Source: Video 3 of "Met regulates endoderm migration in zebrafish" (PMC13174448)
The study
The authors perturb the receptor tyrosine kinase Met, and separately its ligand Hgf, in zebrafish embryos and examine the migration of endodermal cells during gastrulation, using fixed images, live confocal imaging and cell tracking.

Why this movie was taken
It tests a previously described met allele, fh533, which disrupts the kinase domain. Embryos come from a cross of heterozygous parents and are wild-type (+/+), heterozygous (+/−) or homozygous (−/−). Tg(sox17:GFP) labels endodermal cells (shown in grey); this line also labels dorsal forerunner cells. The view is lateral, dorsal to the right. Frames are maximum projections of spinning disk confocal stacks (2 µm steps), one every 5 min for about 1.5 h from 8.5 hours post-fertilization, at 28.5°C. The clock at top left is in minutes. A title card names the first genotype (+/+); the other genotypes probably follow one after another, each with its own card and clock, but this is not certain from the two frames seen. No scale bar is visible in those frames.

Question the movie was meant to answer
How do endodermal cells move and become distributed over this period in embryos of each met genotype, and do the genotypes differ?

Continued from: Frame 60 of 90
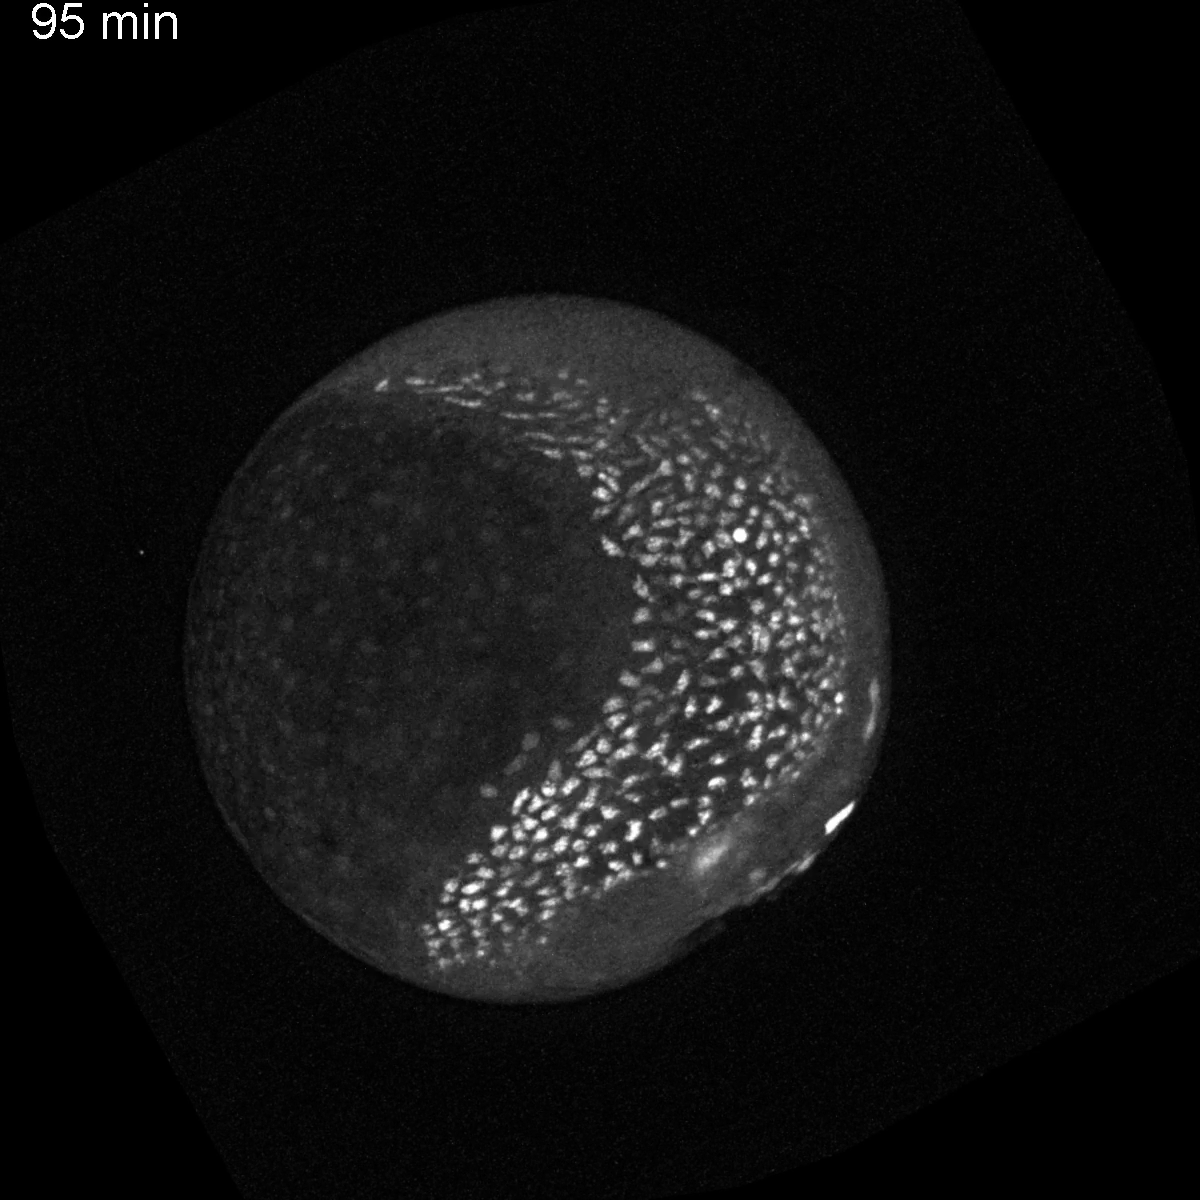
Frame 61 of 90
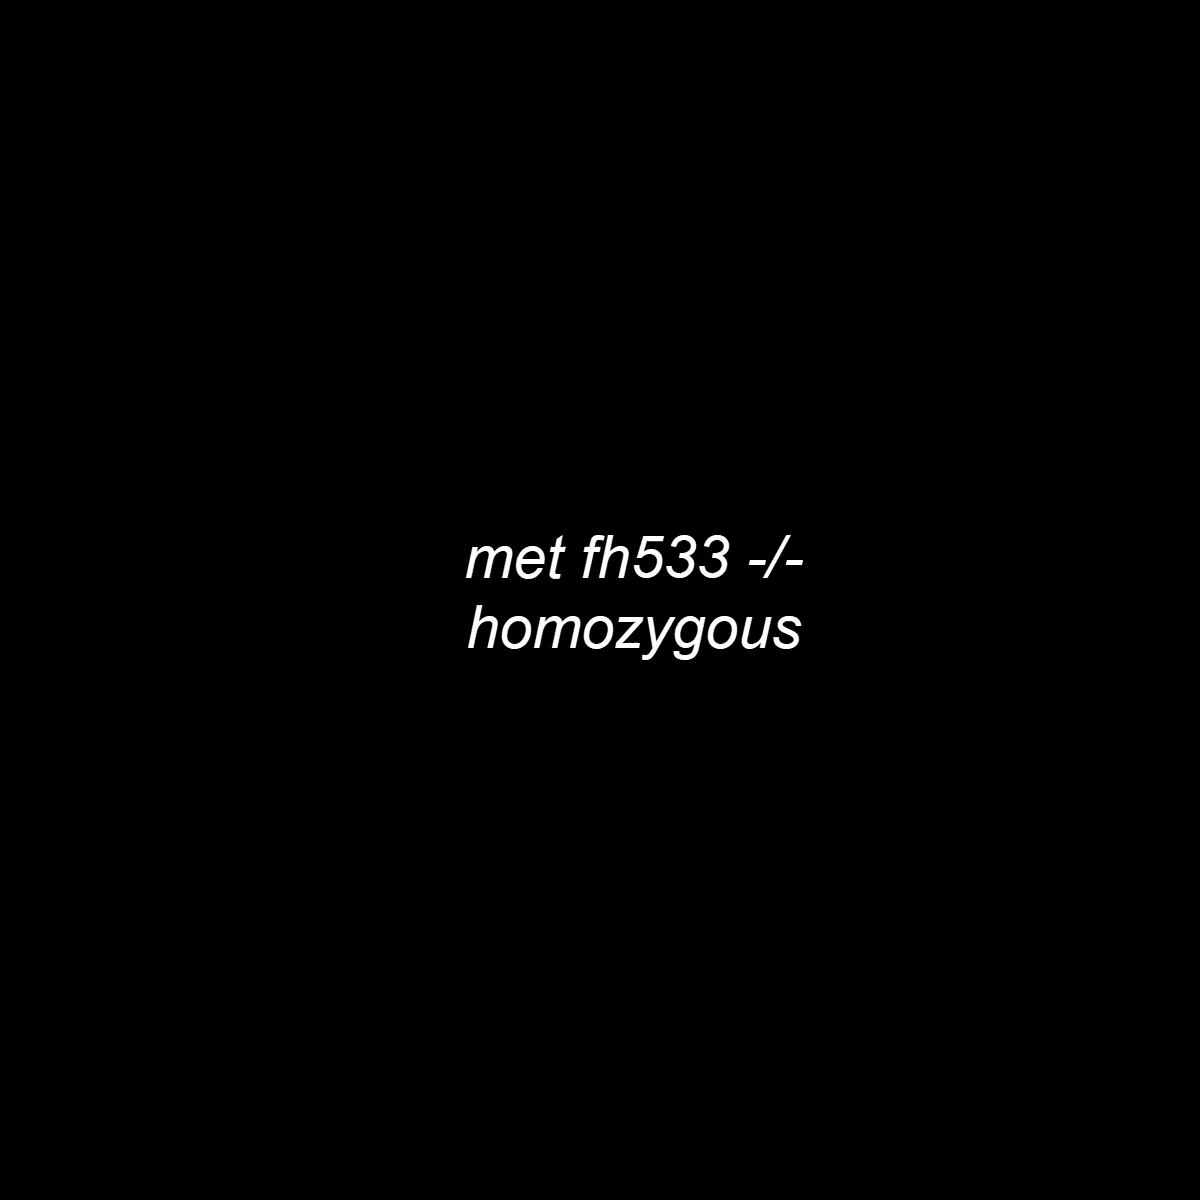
The heterozygous sequence has ended, and the card now introduces the homozygous (−/−) embryo, the critical test; no cells are visible yet. Its zygotic genome, active since about 3 hours in zebrafish, can supply only fh533 Met. Any intact receptor left at 8.5 hours would have to come from the mother, and since met transcript is near baseline at 6 hours (PMC13344959), probably only as persisting protein.

If Met's kinase activity drives endodermal migration, the lateral front should fall clearly below about 2 µm/min, the anterior stream should stay short, or cells should lose their elongated, aligned shapes. Every tissue carries the mutation, but met is enriched in the endoderm at this stage in other embryos (PMC13344959), so a defect would most simply be the endoderm's own.

Normal convergence would suggest that this kinase activity is dispensable now, but would not prove it. The fh533 protein could keep some activity, related pathways could compensate, or maternal Met could persist. With one embryo per genotype, only a large difference would be convincing.

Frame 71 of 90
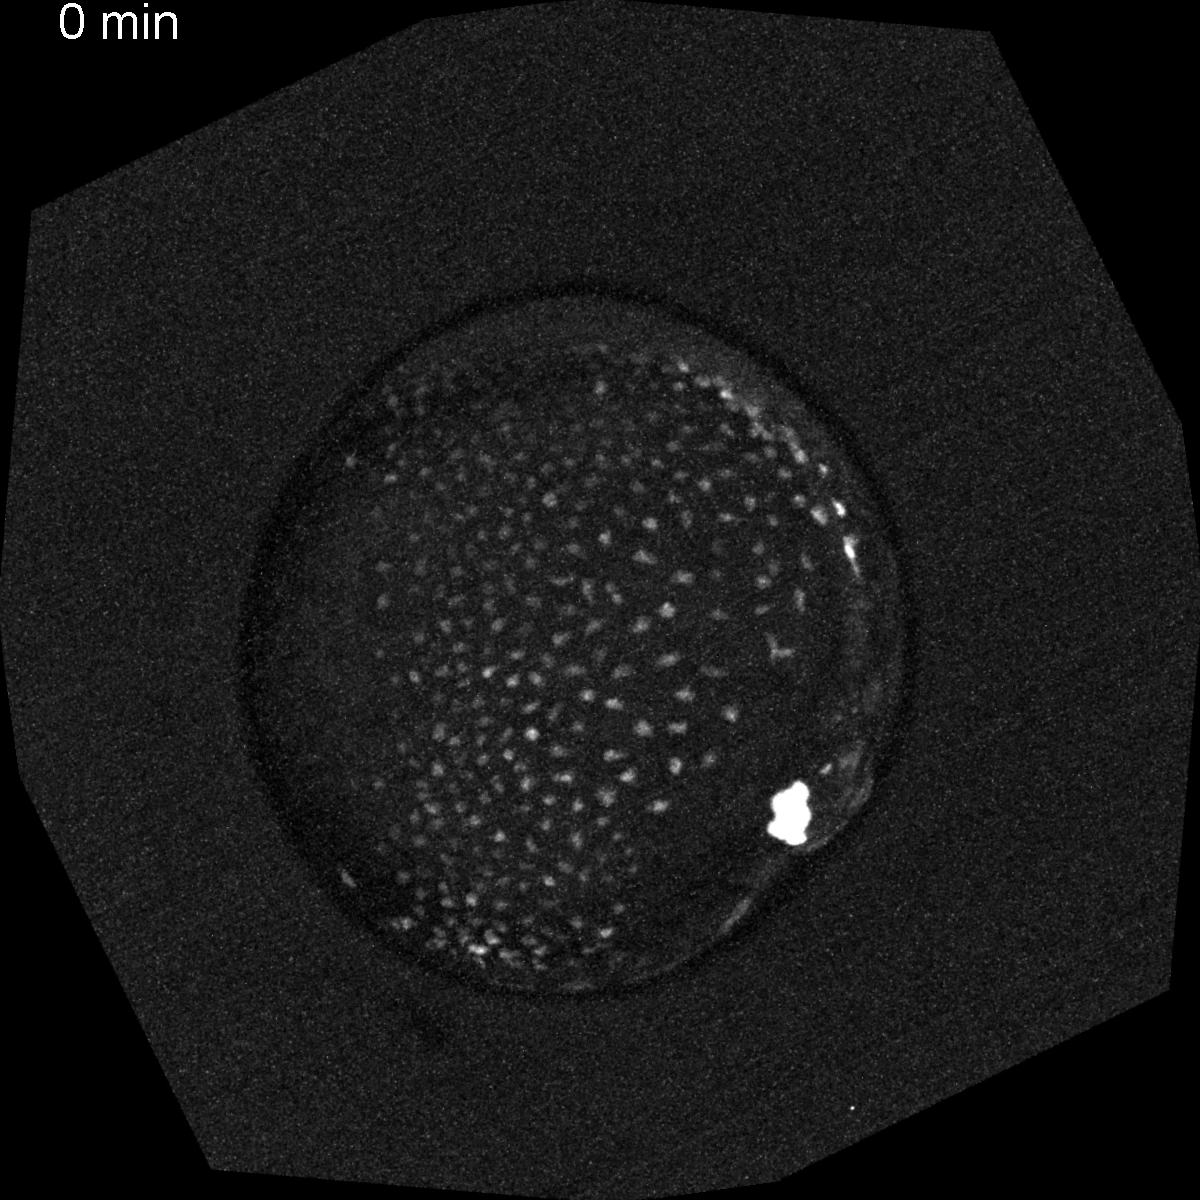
In the homozygote, endodermal cells have also formed and scattered from the margin by the 0-minute start, so they do not need intact zygotic Met to switch on sox17:GFP or disperse early. This fits other embryos, where met rises only after migration has begun (PMC13344959). The cells are numerous and mostly separate, more closely spaced ventrally and vegetally than near the dorsal side. Many are compact, others short and elongated in varied directions, and one dorsal cell has branched protrusions, so the mutant cells can still extend processes.

This field reaches farther ventrally than in the other two embryos, with dim cells even toward the ventral-animal side. Slower convergence before filming could explain that, but so could a slightly younger embryo or a different tilt. The front's speed will be more informative than its starting position.

The compact, very bright cluster at the dorsal margin is probably the forerunners, still packed together. Its brightness could reflect orientation, depth or transgene dose, so it is not evidence of a Met effect.

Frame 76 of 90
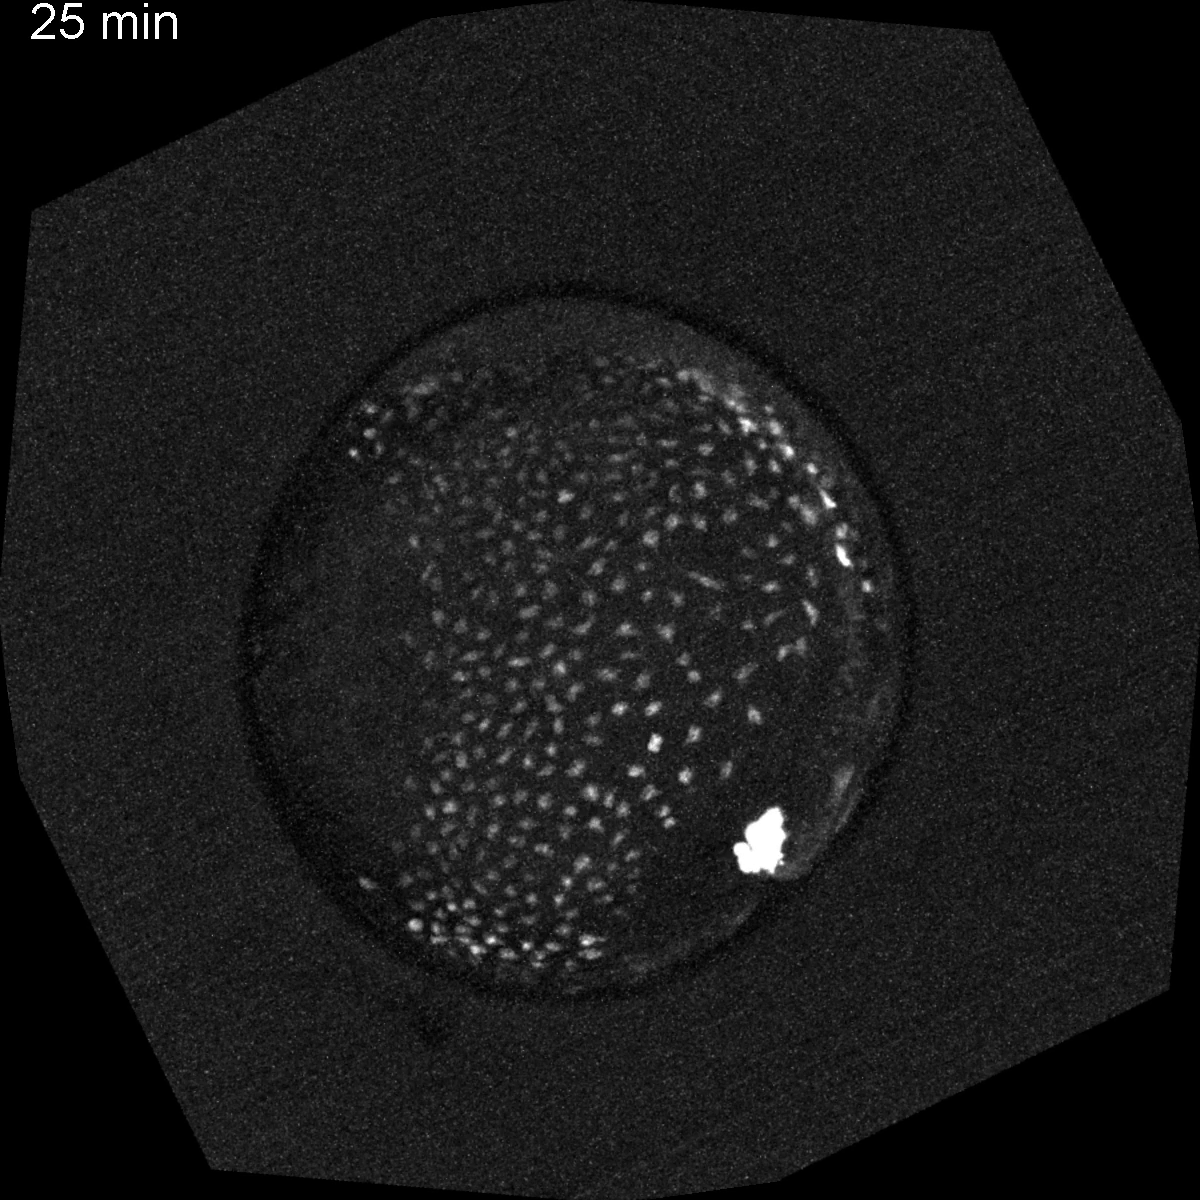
In the homozygote, endodermal cells are converging dorsally, so this movement does not depend on intact zygotic Met. The mid-lateral front advances by about 6% of the embryo's diameter in 25 minutes, roughly 1.5–2 µm/min with the assumed size. This overlaps the early rates in the other embryos and gives no sign of the large slowdown that a strict need for Met would predict. Cells near the dorsal-vegetal edge do not move dorsally but drift vegetally, at about 0.6 µm/min, so the lateral cells crowd up behind them. Many cells are now short ovals elongated along the ventral–dorsal path. At the animal end, more cells appear at the ventral edge, although foreshortening there hides their routes.

Two bright, rounded cells near the dorsal-vegetal edge each become a pair within 5 minutes, one then separating into two cells, which supports division more strongly than earlier flashes did.

The presumed forerunner cluster moves vegetally at about 1.7 µm/min and becomes lobed, fitting ongoing epiboly and rearrangement within the group. The cells drifting vegetally behind it suggest that the posterior axis is beginning to extend. Residual fh533 activity remains a possible explanation for the normal convergence; maternal Met is less likely but not excluded.

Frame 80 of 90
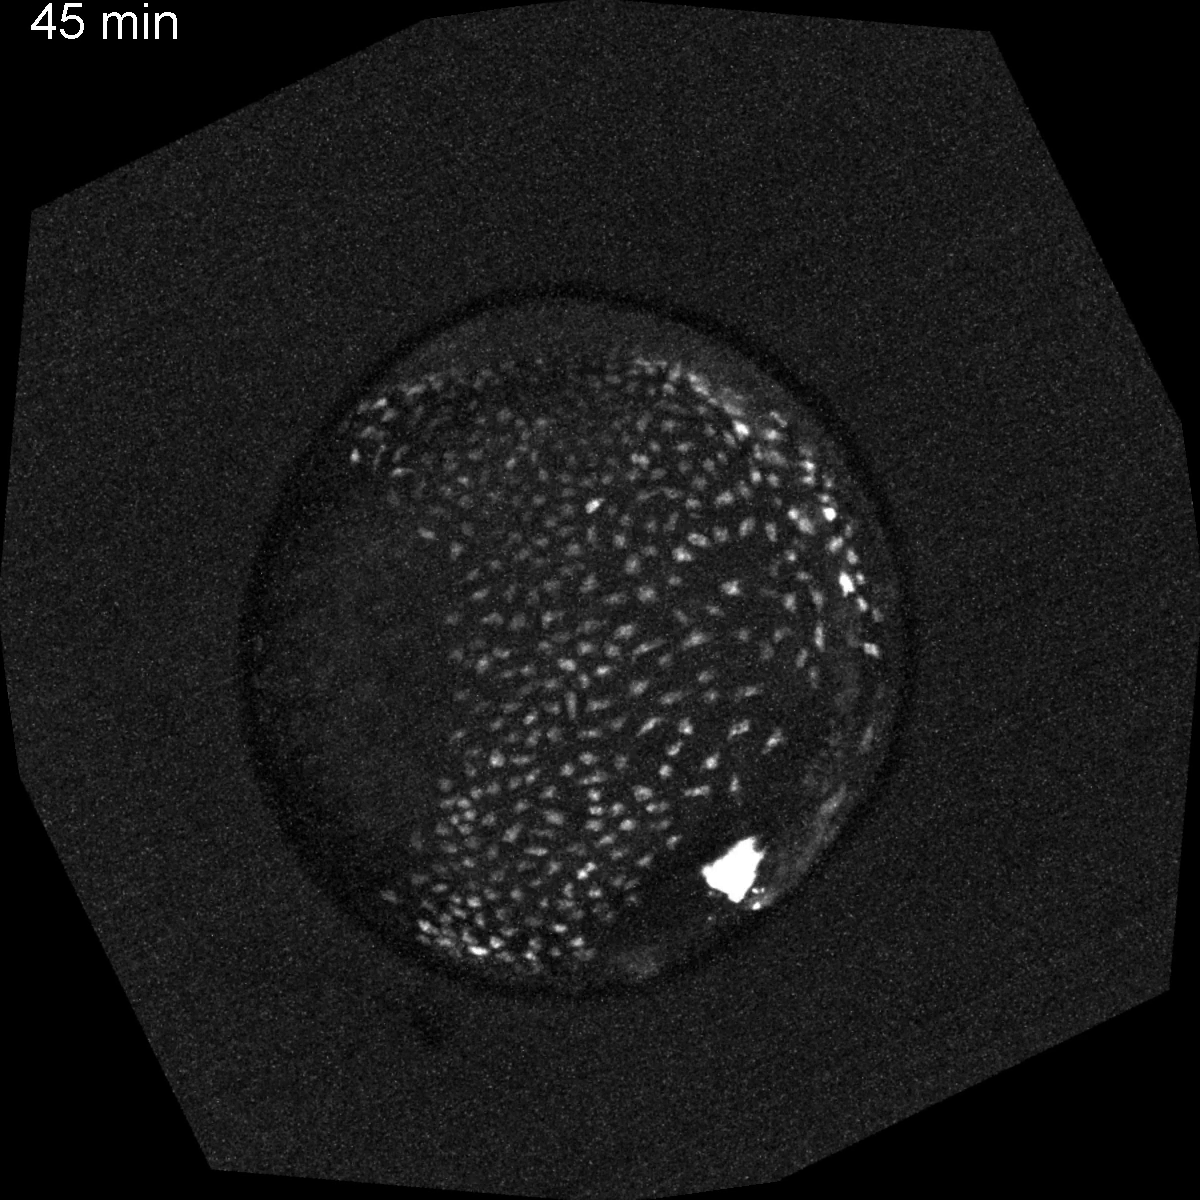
The homozygote's endodermal cells keep converging dorsally without an obvious slowdown, and those near the axis now turn and flow vegetally. The mid-lateral front advances by about 4–5% of the embryo's diameter in 20 minutes, roughly 1.5–2 µm/min with the assumed size, overlapping the other embryos' rates. Dorsal cells move vegetally at about 0.8–1 µm/min while those at the animal end hardly shift along the axis. Cells are thus spread lengthwise as they are gathered sideways, as in convergence and extension, probably partly carried by neighbouring tissue.

The cells have also become more organised: many lateral ones are now elongated and parallel, pointing dorsally and slightly toward the animal pole, close to the direction in which they travel. Cells lacking intact zygotic Met can therefore still align along the migration path, although stretching by converging tissue could contribute.

Anterior cells at the ventral edge hardly advance, though some become thinner there, and the ventral-marginal arm creeps only slightly dorsally. A two-lobed cell near the dorsal-vegetal edge separates into two by 30 minutes, and another rounded cell becomes a pair by 45, so division continues.

The presumed forerunner cluster moves vegetally by about 6% of the embryo's diameter and loses its lobe, compacting into a wedge, as expected if it follows the margin during epiboly.

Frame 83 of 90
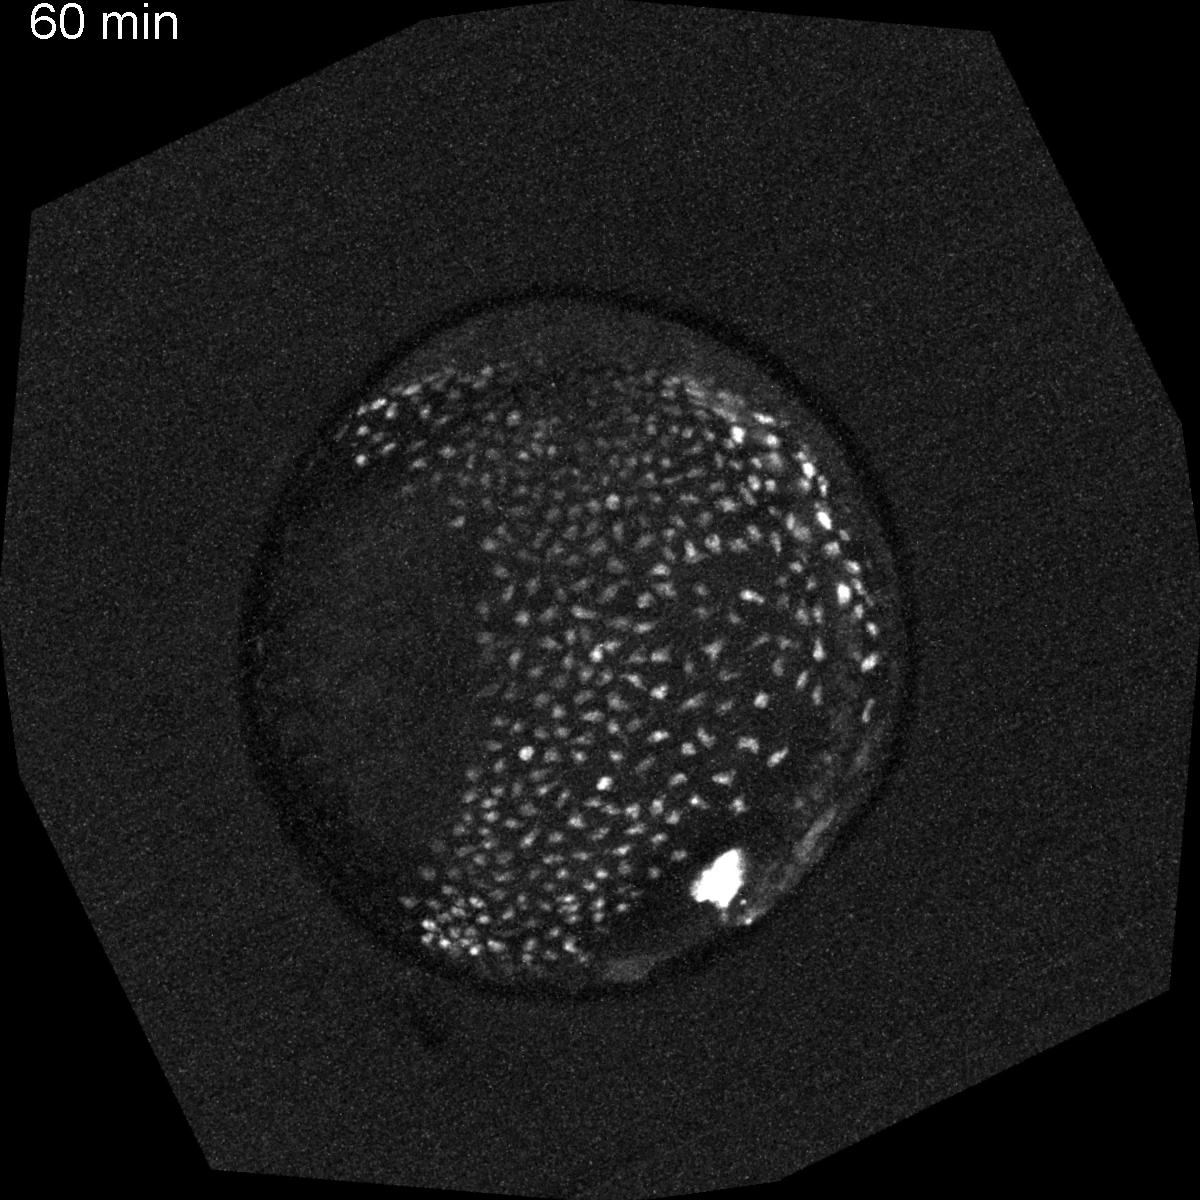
Endodermal cells in the homozygote are still converging dorsally without slowing. The mid-lateral front advances by about 5% of the embryo's diameter in 15 minutes, roughly 2–2.5 µm/min with the assumed size, matching the other two embryos. The anterior stream's tip hardly advances while the front beside it withdraws dorsally, so the population takes on their crescent outline, though its band is still much broader. The ventral arm creeps dorsally, its cells crowding near the margin.

Cells near the axis keep flowing vegetally, by about 2% of the diameter, while those toward the animal pole shift much less. This gradient shows the endoderm lengthening along the axis as it converges, probably partly carried by neighbouring tissue.

The strong parallel alignment seen at 45 minutes has eased: lateral cells are about as elongated as before, but they point in more varied directions, so alignment may be transient. One bright, compact dorsal cell stretches out without splitting, so brightness alone does not identify a dividing cell here. The presumed forerunner cluster continues vegetally and narrows.

